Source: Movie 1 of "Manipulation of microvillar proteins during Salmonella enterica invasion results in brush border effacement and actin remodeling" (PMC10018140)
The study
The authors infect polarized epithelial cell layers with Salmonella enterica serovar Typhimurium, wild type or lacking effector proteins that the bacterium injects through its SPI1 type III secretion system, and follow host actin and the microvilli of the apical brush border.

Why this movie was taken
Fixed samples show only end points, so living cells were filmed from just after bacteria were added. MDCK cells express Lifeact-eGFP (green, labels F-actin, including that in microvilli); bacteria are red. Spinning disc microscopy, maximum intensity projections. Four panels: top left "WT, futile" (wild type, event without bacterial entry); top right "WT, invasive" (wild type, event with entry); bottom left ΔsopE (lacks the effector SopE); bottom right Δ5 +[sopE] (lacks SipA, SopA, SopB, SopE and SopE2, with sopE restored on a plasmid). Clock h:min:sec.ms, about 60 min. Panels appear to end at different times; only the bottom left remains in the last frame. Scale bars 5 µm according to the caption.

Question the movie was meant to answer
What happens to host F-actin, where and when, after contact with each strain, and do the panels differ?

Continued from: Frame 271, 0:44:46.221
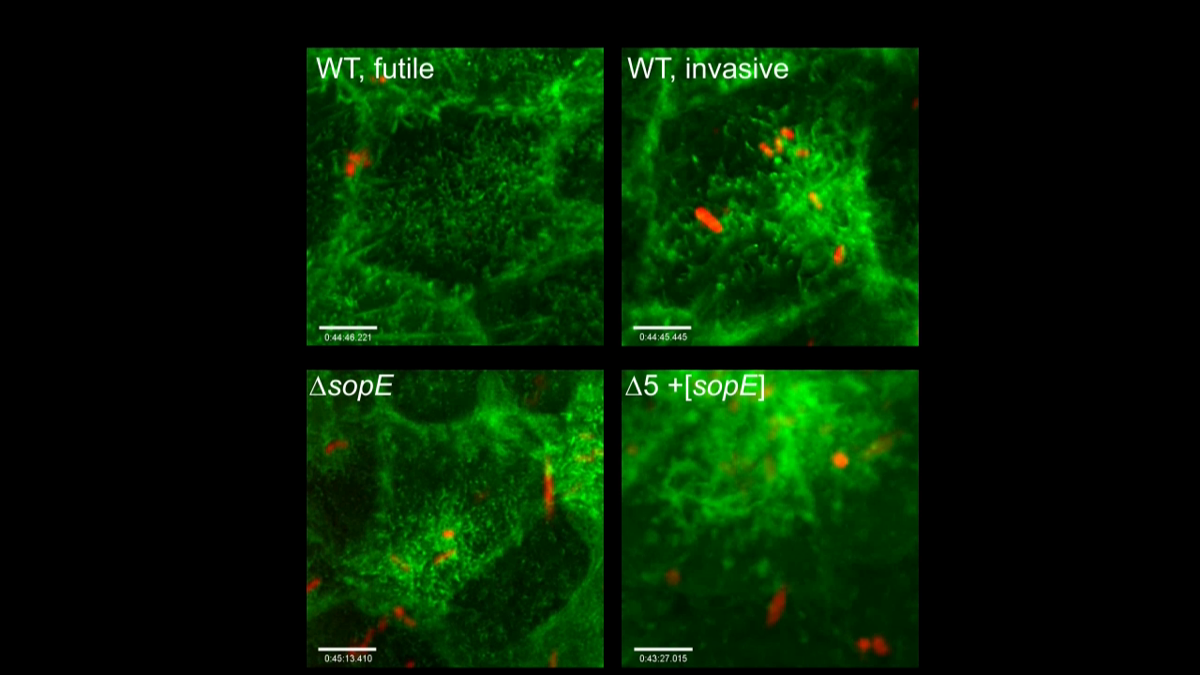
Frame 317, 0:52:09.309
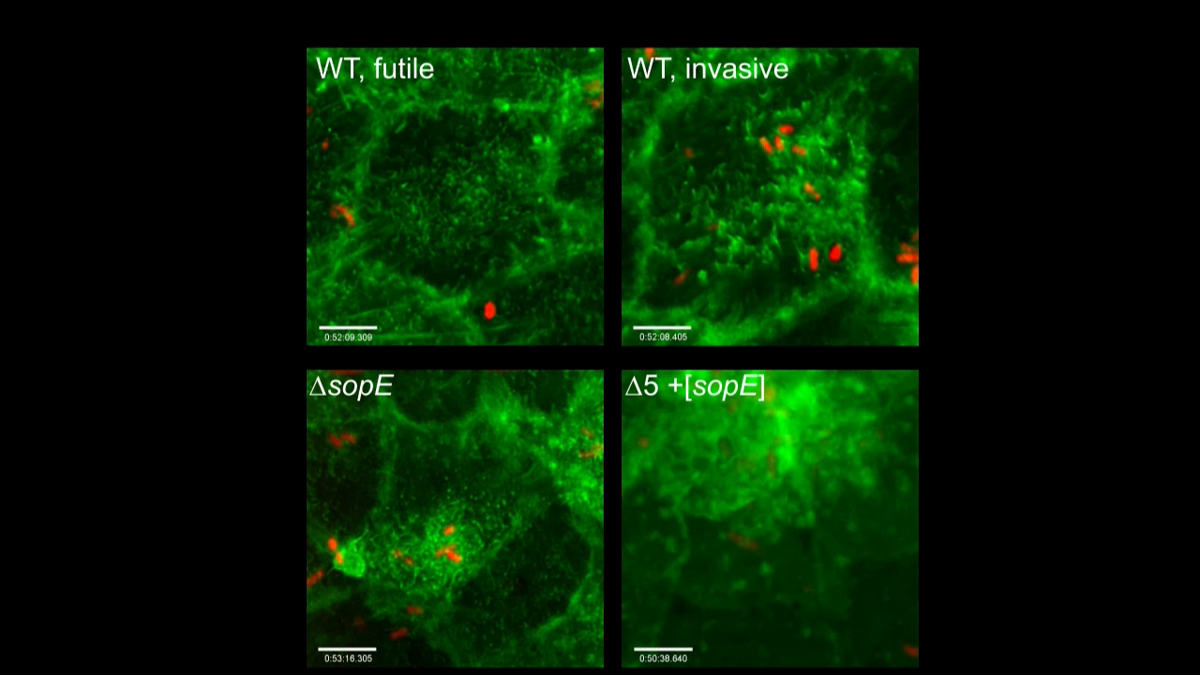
The wild-type-infected cell has almost finished dismantling its third ruffle and is covered with F-actin rods. In the invasive panel, the diffuse mesh thins into separate rods by about 47:04, and rods extend across previously bare surface at about 0.6 per µm². They remain longer, more curved and less even than the futile panel's microvilli, which fits reticular F-actin better than a restored brush border. The first site's four bacteria and the third ruffle's founder stay put. The newcomer present since 41:32 is one of a pair from 47:04, by arrival or division, yet no ruffle follows, nor do other visitors start one. A ring about 1.5 µm wide at 49:50, gone by 50:45, may be actin around a vesicle or membrane fold.

In ΔsopE, a bacterium that joined the long-docked ones by 45:36 gains F-actin from 47:54, a dome nearly 5 µm wide by 49:50, which disperses by 52:07. Another site at the cell's edge starts a patch by 50:58, a small ring by 51:21 and a 3 µm dome by 53:16; responses remain local.

The Δ5 +[sopE] meshwork becomes finer and more diffuse but dims by less than a tenth, so its decline is slow.

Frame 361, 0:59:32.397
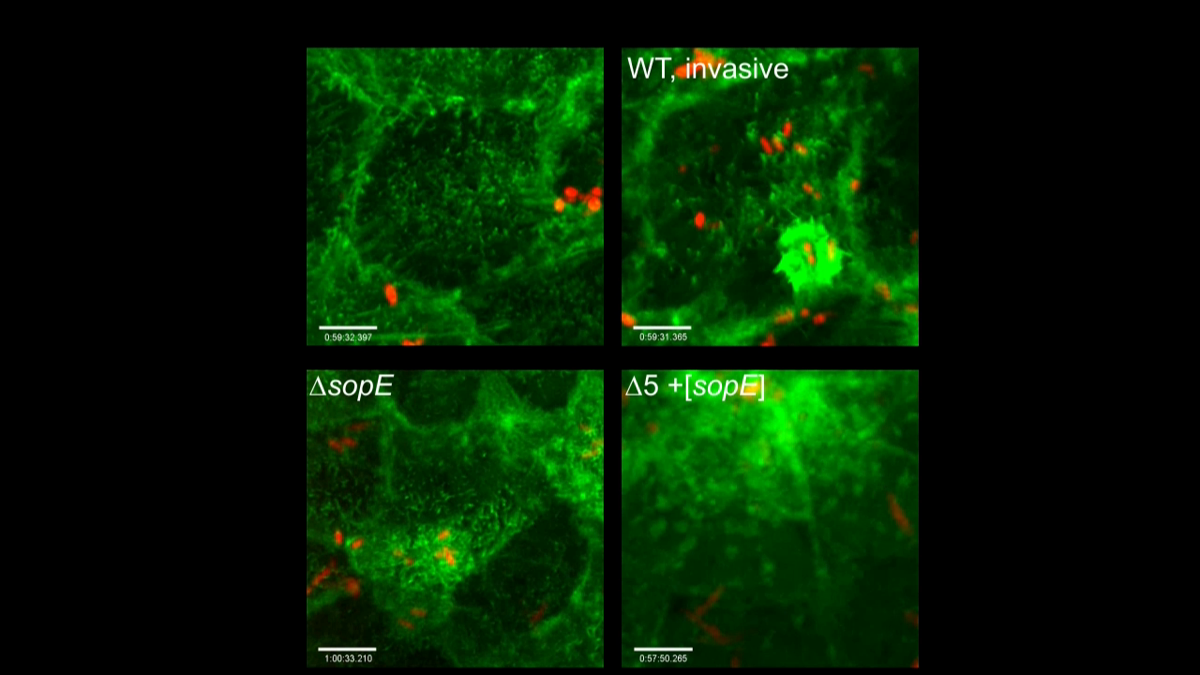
Wild-type Salmonella founds yet another ruffle on the same host cell, at a docked pair that had raised none for over ten minutes. In the invasive panel, other bacteria touch the pair at 54:27 without effect and again at 57:13. By 58:36 an F-actin patch about 3 µm wide surrounds one member, with more visitors against it, and by 59:31 it is a spiked ruffle about 6 µm across overlapping both. The long lag followed by fast assembly fits a delivery threshold, but the visitors' effectors could have triggered it. They have left its margin by 59:31, so again not all contacts are captured.

The surface rods hold at about 0.6 per µm² through 58:08, then fall to under 0.5 as this ruffle grows, with diffuse Lifeact falling too. This repeats, more weakly, the loss that followed the first ruffle, as if each new ruffle draws on the same actin. The older sites' bacteria stay put.

In ΔsopE, the edge dome shrinks from 54:25 to a small focus by 57:52, and a thin F-actin disc about 3 µm wide forms around another boundary bacterium by 58:38 and fades by 1:00:10. The Δ5 +[sopE] meshwork loses its folded margin and dims slightly, suggesting waning SopE signalling, though blur contributes. The futile brush border remains intact.

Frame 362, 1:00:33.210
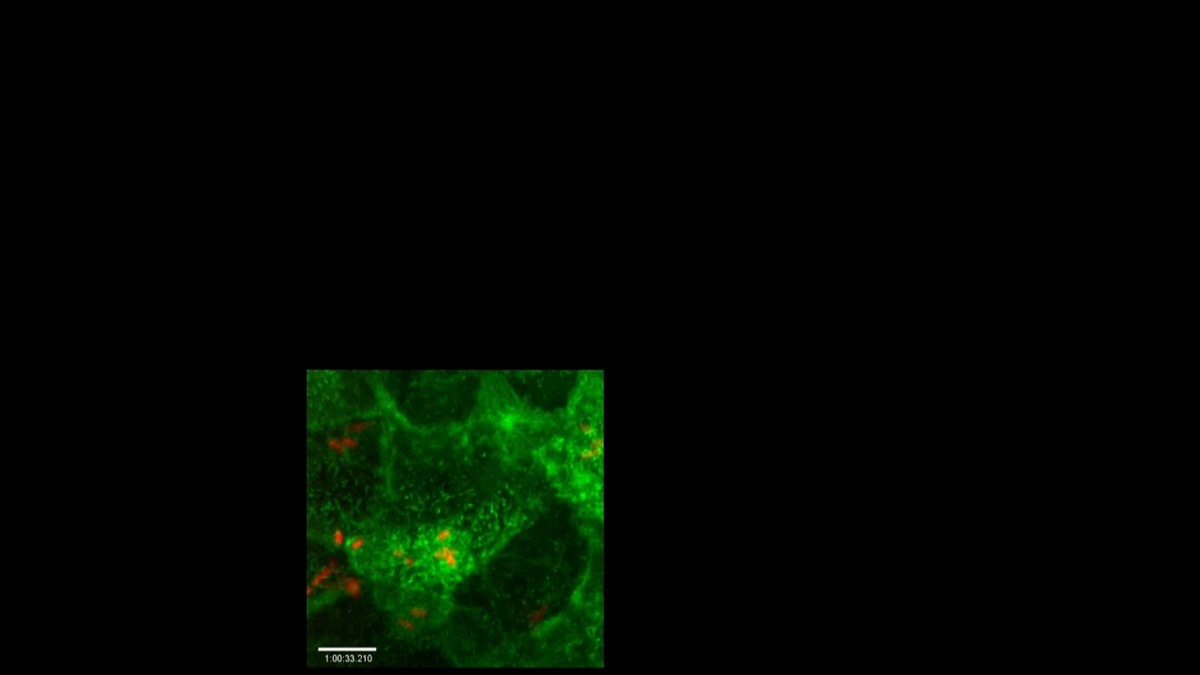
The ΔsopE-exposed cells end the movie with bacteria lying among dense, short microvillus-like F-actin rods and no active dome. The clock still reads 1:00:33, the same time point as in the previous frame, so this adds no new behaviour. The other panels have ended, leaving the fate of the latest wild-type ruffle unknown.

Across the hour, these fields differ mainly in how far and how long actin responds. Wild-type bacteria that trigger entry raise large, repeated ruffles on a cell that loses its brush border, whereas ΔsopE bacteria raise small domes that collapse within minutes to speckled halos and leave the cell's microvilli in place. SopE without the other four effectors sustains broad, loosely organized sheets. SopE therefore probably supplies the strong Rac1/Cdc42 drive for spreading, SopE2 could support the local domes, and the other effectors may help compact and end ruffles. In the futile panel, passing contact leaves microvilli intact, but no bacterium there holds one place for more than about two minutes, so the panel shows brief contact rather than docking without response. Each panel shows only one field, and the projections cannot prove entry.

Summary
Salmonella injects effectors that make the epithelial cell remodel its apical F-actin, normally arranged in microvilli. In the invasive wild-type panel, a bacterium in place since the first frame triggers assembly only by 4:37. The ruffle spreads to about 12 µm near 8:18, while microvillar puncta elsewhere on the cell fall from about 0.6 to 0.2 per µm² by 6:28. It then compacts and breaks into puncta from 17:32. The same cell raises new ruffles from about 21:41, 32:45 and 58:36, dismantling old ones as new ones grow, so both assembly and shutdown are controlled site by site. Longer, uneven F-actin rods reach the original density by 44 min but thin again as the last ruffle grows.

ΔsopE bacteria raise compact domes 3 to 5 µm wide that collapse within minutes, some leaving a speckled F-actin halo. In Δ5 +[sopE], F-actin appears by 17 s, spreads to about 13 µm by 5 min and remains as a loose meshwork. SopE probably drives spreading through Rac1/Cdc42, and SopE2 could support the ΔsopE domes. The futile panel's brush border persists.

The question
The movie answers this partly. F-actin assembles around docked bacteria, and the panels differ in extent and duration: large, repeated, spiky ruffles with loss of microvilli in invasive wild type (6:28, 23:04, 35:32); small, brief domes among microvilli in ΔsopE (6:31); broad, persistent sheets with SopE but not the other four effectors (6:03, 22:09, 34:15); and no clear ruffle in the futile panel (23:05, 35:32). No futile bacterium holds one place for more than about two minutes, so that panel does not test docking without entry. Each condition is one field, bacterial numbers differ, and projections cannot prove entry. Δ5 +[sopE] was already responding at time zero and showed few microvilli, so brush-border loss cannot be judged there. Plasmid expression may also exceed the normal SopE dose.

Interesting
First, a local wild-type ruffle accompanies microvillus loss far across the same cell, starting within 30 s of the compact dome. Diffuse Lifeact outside the ruffle falls by about 45% with the first ruffle and 30% with the second, which favours competition for actin, though the probe itself may be drawn away and diffusing effectors could contribute. The rods that return resemble reticular F-actin, reported to replace microvilli after SopE-dependent entry (PMC11183102). I am fairly confident of the loss, not its cause. Imaging an ezrin or villin marker with a Rac1/Cdc42 biosensor, with and without Arp2/3 inhibition, would test it.

Second, waiting times vary far more than assembly speed. Wild-type founders sit for at least 4.5, then 15 and 5 min before F-actin appears, and one ΔsopE bacterium waits about 30 min, yet each dome then forms within about a minute. Delivery probably limits onset. Other bacteria touch the founder in the frame before F-actin at 4:09 and 32:18, but visits to the second founder at 9:14 and 12:27 trigger nothing, so help from visitors is a low-confidence idea. Fast imaging with an effector-translocation reporter could separate the two.

Third, "spared" may be too strong for ΔsopE: by 1:00:33 F-actin looks denser around the clustered bacteria, although rod length across the cell has barely changed. Other work reports reticular actin and brush-border loss only after several ΔsopE bacteria invade one cell (PMC11183102), so this could be an early stage; focus or light exposure could contribute. My confidence is low. Uninfected and secretion-deficient controls, plus scanning electron microscopy, would test it.

